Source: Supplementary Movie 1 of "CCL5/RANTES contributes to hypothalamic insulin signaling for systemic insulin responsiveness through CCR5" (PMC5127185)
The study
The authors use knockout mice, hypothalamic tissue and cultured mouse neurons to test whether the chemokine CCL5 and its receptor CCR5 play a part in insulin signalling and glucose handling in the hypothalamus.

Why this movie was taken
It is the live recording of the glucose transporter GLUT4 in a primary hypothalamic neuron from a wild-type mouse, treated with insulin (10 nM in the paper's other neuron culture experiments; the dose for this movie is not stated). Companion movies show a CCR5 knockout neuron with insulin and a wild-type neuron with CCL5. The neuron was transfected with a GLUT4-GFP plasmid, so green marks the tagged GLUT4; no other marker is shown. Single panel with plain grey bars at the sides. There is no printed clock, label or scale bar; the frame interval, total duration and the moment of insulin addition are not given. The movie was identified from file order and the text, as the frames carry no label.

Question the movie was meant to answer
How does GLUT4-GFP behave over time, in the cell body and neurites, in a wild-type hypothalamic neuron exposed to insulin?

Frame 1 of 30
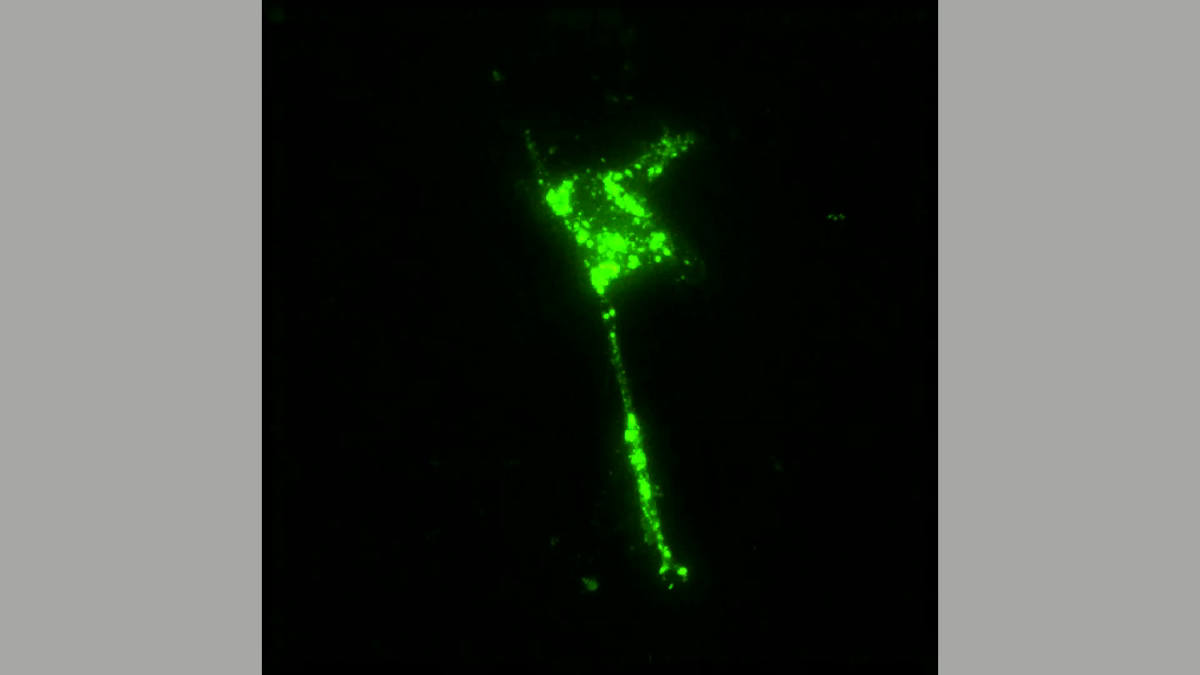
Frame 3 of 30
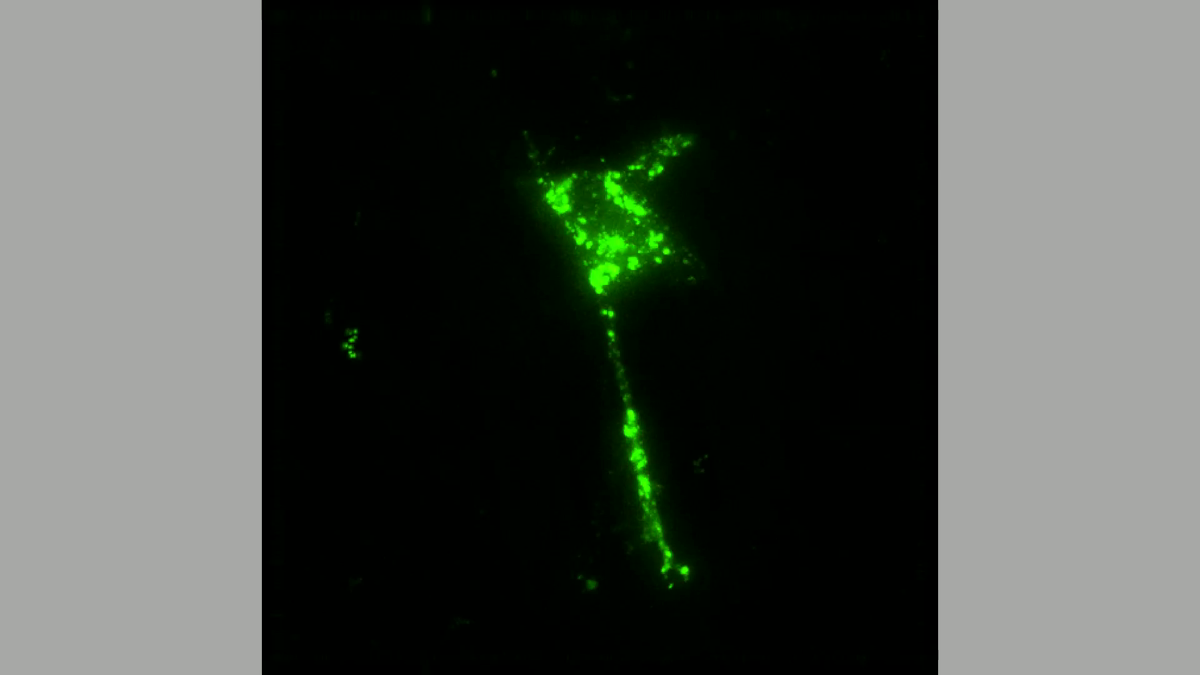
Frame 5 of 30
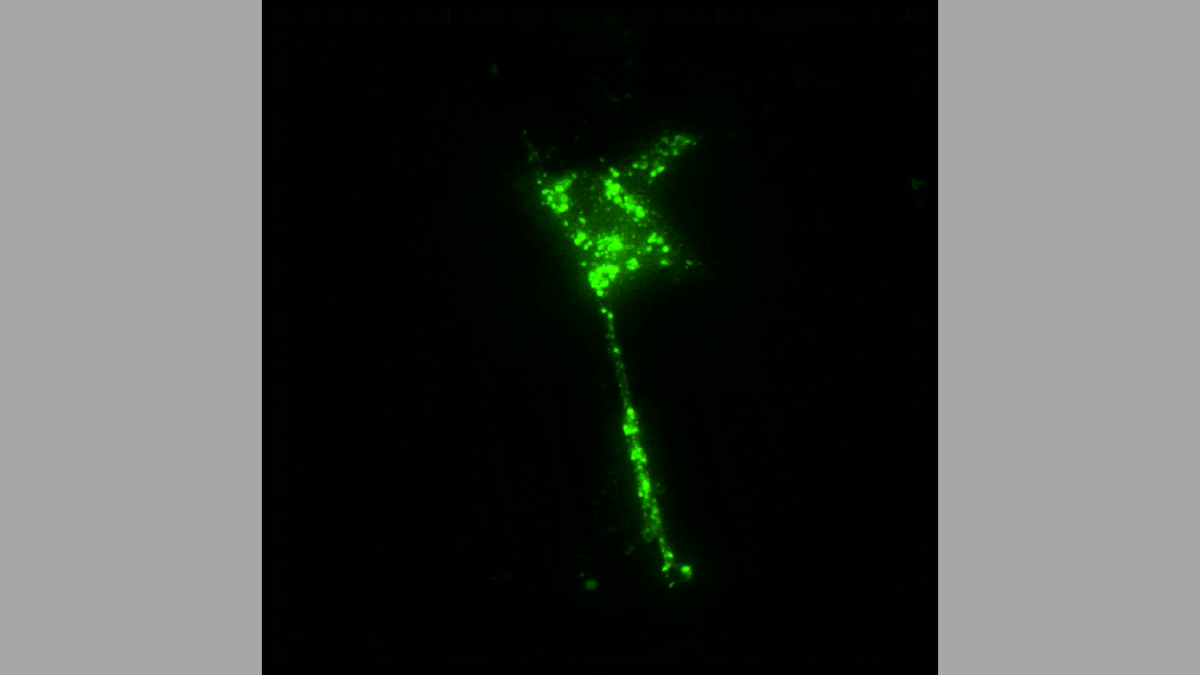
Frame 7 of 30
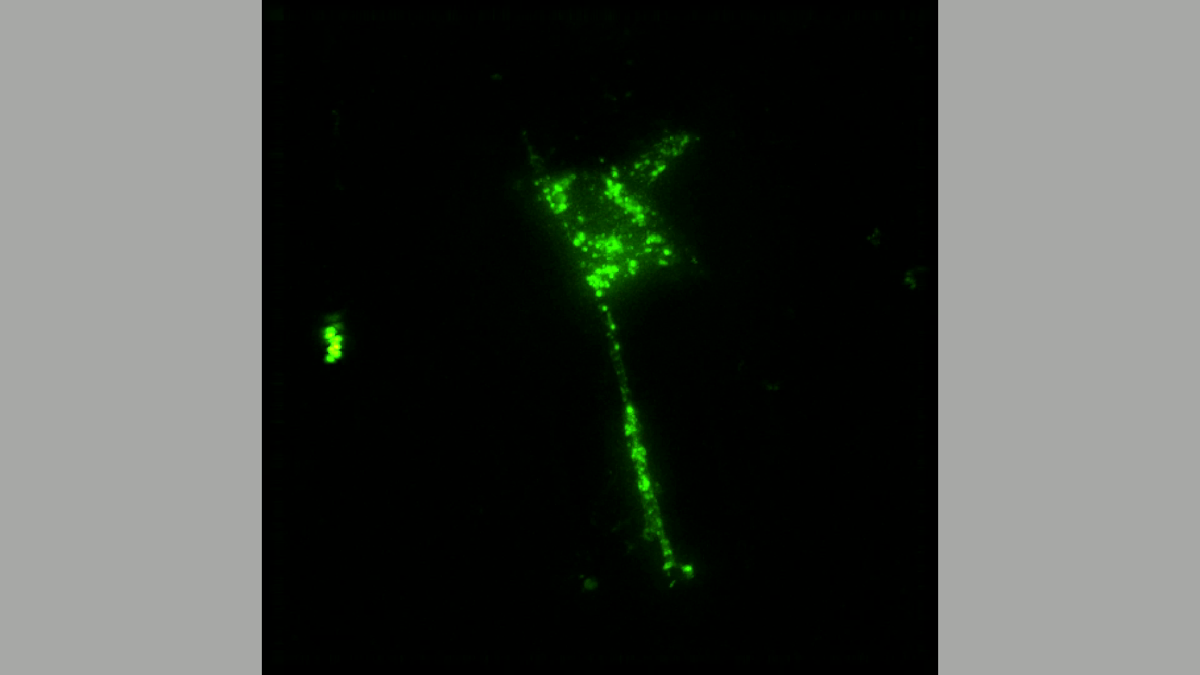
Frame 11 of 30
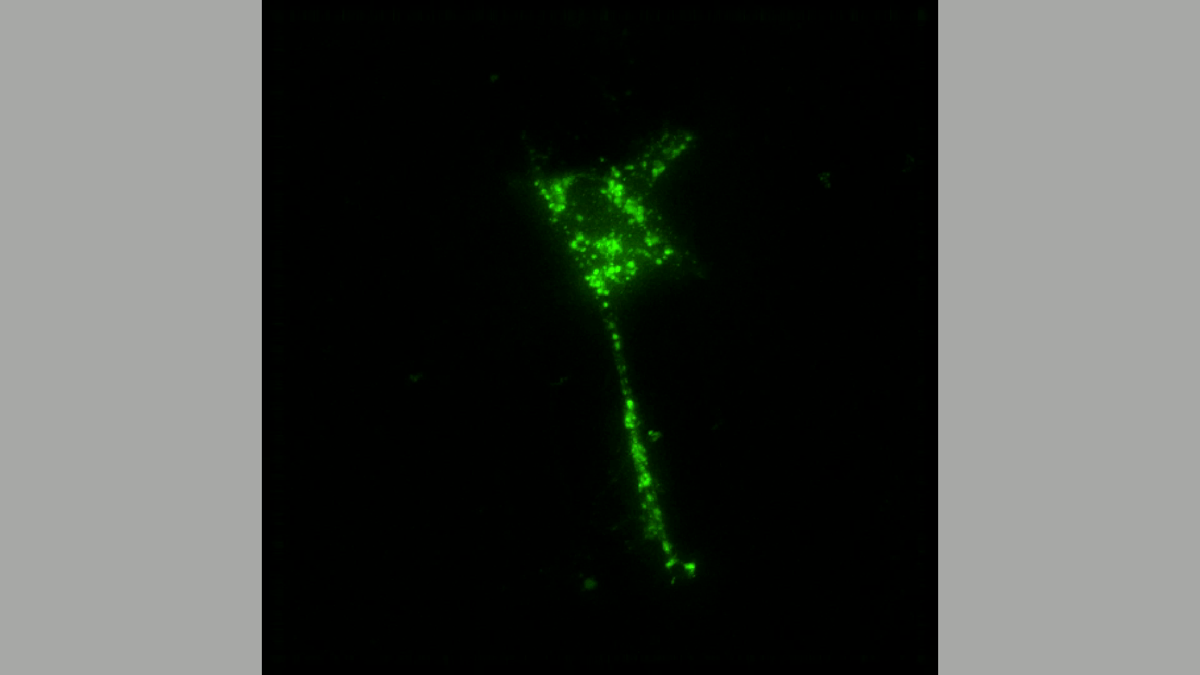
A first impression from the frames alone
GLUT4 compartments in the neurite shaft creep steadily toward the cell body, shortening the thin stretch, while small carriers run the other way. Seen: the innermost outer compartment shifts toward the cell body gradually from the first frames to the last, the upper cell-body clusters stay in place, and the tip moves inward much less. From frames 16 to 24, paused small puncta shift inward with it. Established: cultured neurites can retract by actomyosin contraction, and developing neurites can show flow of the microtubule array toward the cell body. Inference: the shaft or its microtubules may be flowing back as a bulk carrier of GLUT4 stores, with motor-driven outward runs on top of it. A shaft-level shape response in an insulin-treated neuron is not mentioned in the background, which is concerned only with GLUT4. Slow retrograde transport of one large compartment, or ordinary retraction under illumination, would also fit.

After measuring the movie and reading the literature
GLUT4 clusters in one neurite drift toward cell body
In one insulin-treated mouse neuron, clusters of the glucose transporter GLUT4 in the inner and middle part of a long branch drift together toward the cell body while a few small carriers nearby hop outward, but whether the branch's skeleton, a contraction or ordinary transport moves them is untested.

Mechanism cannot be settled here. Only GLUT4 is labelled, there is one neuron, and there is no clock, scale, vehicle or low-light control. The one test the movie allows, whether paused puncta move with the shaft, gave a mixed answer.

What is seen is clear. In the long process, the bright outer compartments creep toward the cell body while the soma stays put. Linking kymograph features blindly, 16 of 18 shaft tracks move inward and 0 of 10 soma tracks do. The innermost cluster moves at 1.30+-0.02 px per frame, about 35 px in all, the tip peak at 0.41. Debris moves about 5 px, mainly sideways, and imposed test shifts are recovered. Fading is heavy, but drift continues after saturation has gone. The thin stretch shortens from both ends, because a cone of small puncta also grows out from the soma. Small carriers do run outward, though few: 2 of 9 strictly linked tracks.

Does this show the shaft or its microtubules flowing back? Partly. Neighbouring clusters and the gaps between them move together, and the innermost part outruns the tip, which uniform shrinkage onto a fixed soma would not give. Against it, the shaft is not rigid: in frames 5-14 speed falls from about 1.4 at the inner edge to 0.3 in the middle, slower than the tip region, and only later do they approach each other. In the thin stretch, 4 of 9 tracks move inward, 3 are still and 2 go outward; one paused punctum drifts with the shaft (frames 20-24) and one does not (frames 16-18). That pattern leaves local contraction of the thin stretch, perhaps light-induced, as a near-equal rival, and slow transport of separate compartments as a lesser one.

The companion movies cannot decide: the knockout movie shows two dots stepping inward past stationary material, and the CCL5 movie fades.

The source paper displays this neuron in Fig. 5g, with its innermost arrow nearer the soma after insulin, and calls it insulin-stimulated GLUT4-GFP neurite movement. It gives no direction, speed or flow; its Supplementary Information was unavailable. Synchronous inward flow of the microtubule array in young neurites is known (PMC9635824). What remains new is narrow: GLUT4 clusters in a single insulin-exposed hypothalamic neuron show drift of similar appearance, and part of the displayed GLUT4 movement may belong to the shaft. Whether insulin matters is untested. A photoconverted tubulin patch beside GLUT4, with vehicle and lower light, would decide.

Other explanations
(1) Contraction or tension release, especially of the thin inner stretch, with or without light damage: about 35%. For: the thin stretch shortens while the neurite tip withdraws a little; the path straightens sideways; speed rises toward the thin stretch in f5-14; heavy bleaching; blue light can retract neurites through myosin (PMC6890775, N2a cells, focused spot at far higher intensity). Against: a punctum at 359-353 moves at or above shaft speed although it lies well inside the supposed contracting zone (1 case only). (2) Slow motor transport of large compartments through a still shaft: about 15%. For: unequal speeds, static puncta beside moving clusters, individual inward dots in movie 2. Against: near-simultaneous movement of many neighbouring clusters and the gaps between them. (3) Soma spreading into the neurite as the whole cause: about 4%; it adds to shortening but cannot move outer clusters. (4) Drift, focus or bloom: about 1%; soma and debris controls exclude it.

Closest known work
Nearest: PMC9635824 (opened in passages): photoconverted microtubule patches in developing neurites move synchronously to the soma at 0.53 um/min, partly dynein dependent, also without retraction. Same: coherent inward drift along a neurite. Differs: microtubules marked directly, calibrated, many neurites; no GLUT4 or insulin. Left as new: only that GLUT4-GFP clusters in one insulin-exposed hypothalamic neuron show a drift of this appearance. PMC9635826 (opened in passages): collective inward or outward movement of microtubule-associated patches, 0.04-0.3 um/min. PMC6275320 (opened in passages): review; docked mitochondria report bulk axon movement; myosin II drives retraction. PMC6890775 (opened in passages): blue-light neurite retraction. PMC4020800 (opened in passages): propofol retracts neurites and reverses vesicle transport. PMC5544698 (abstract only): bulk forward movement, the opposite direction. Searches on neuronal GLUT4 transport and insulin-induced retraction gave no matching title or abstract.

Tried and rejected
My first draft said the drift is fastest near the cell body and slower at the tip all along, and that material flows into the soma at undiminished speed. A check does not support either as a general statement: speed is not monotonic and the middle shaft is no faster than the tip region in f5-14. Both were withdrawn. Phase correlation failed on a library option. Threshold edge finding jumped to puncta after f18. Hillock width measurement was too noisy to use. Two automatic puncta tracks switched carriers ('hillock punctum', 'thin 395'). The first movie 2 right-neurite kymograph crossed the grey bar and was redone.

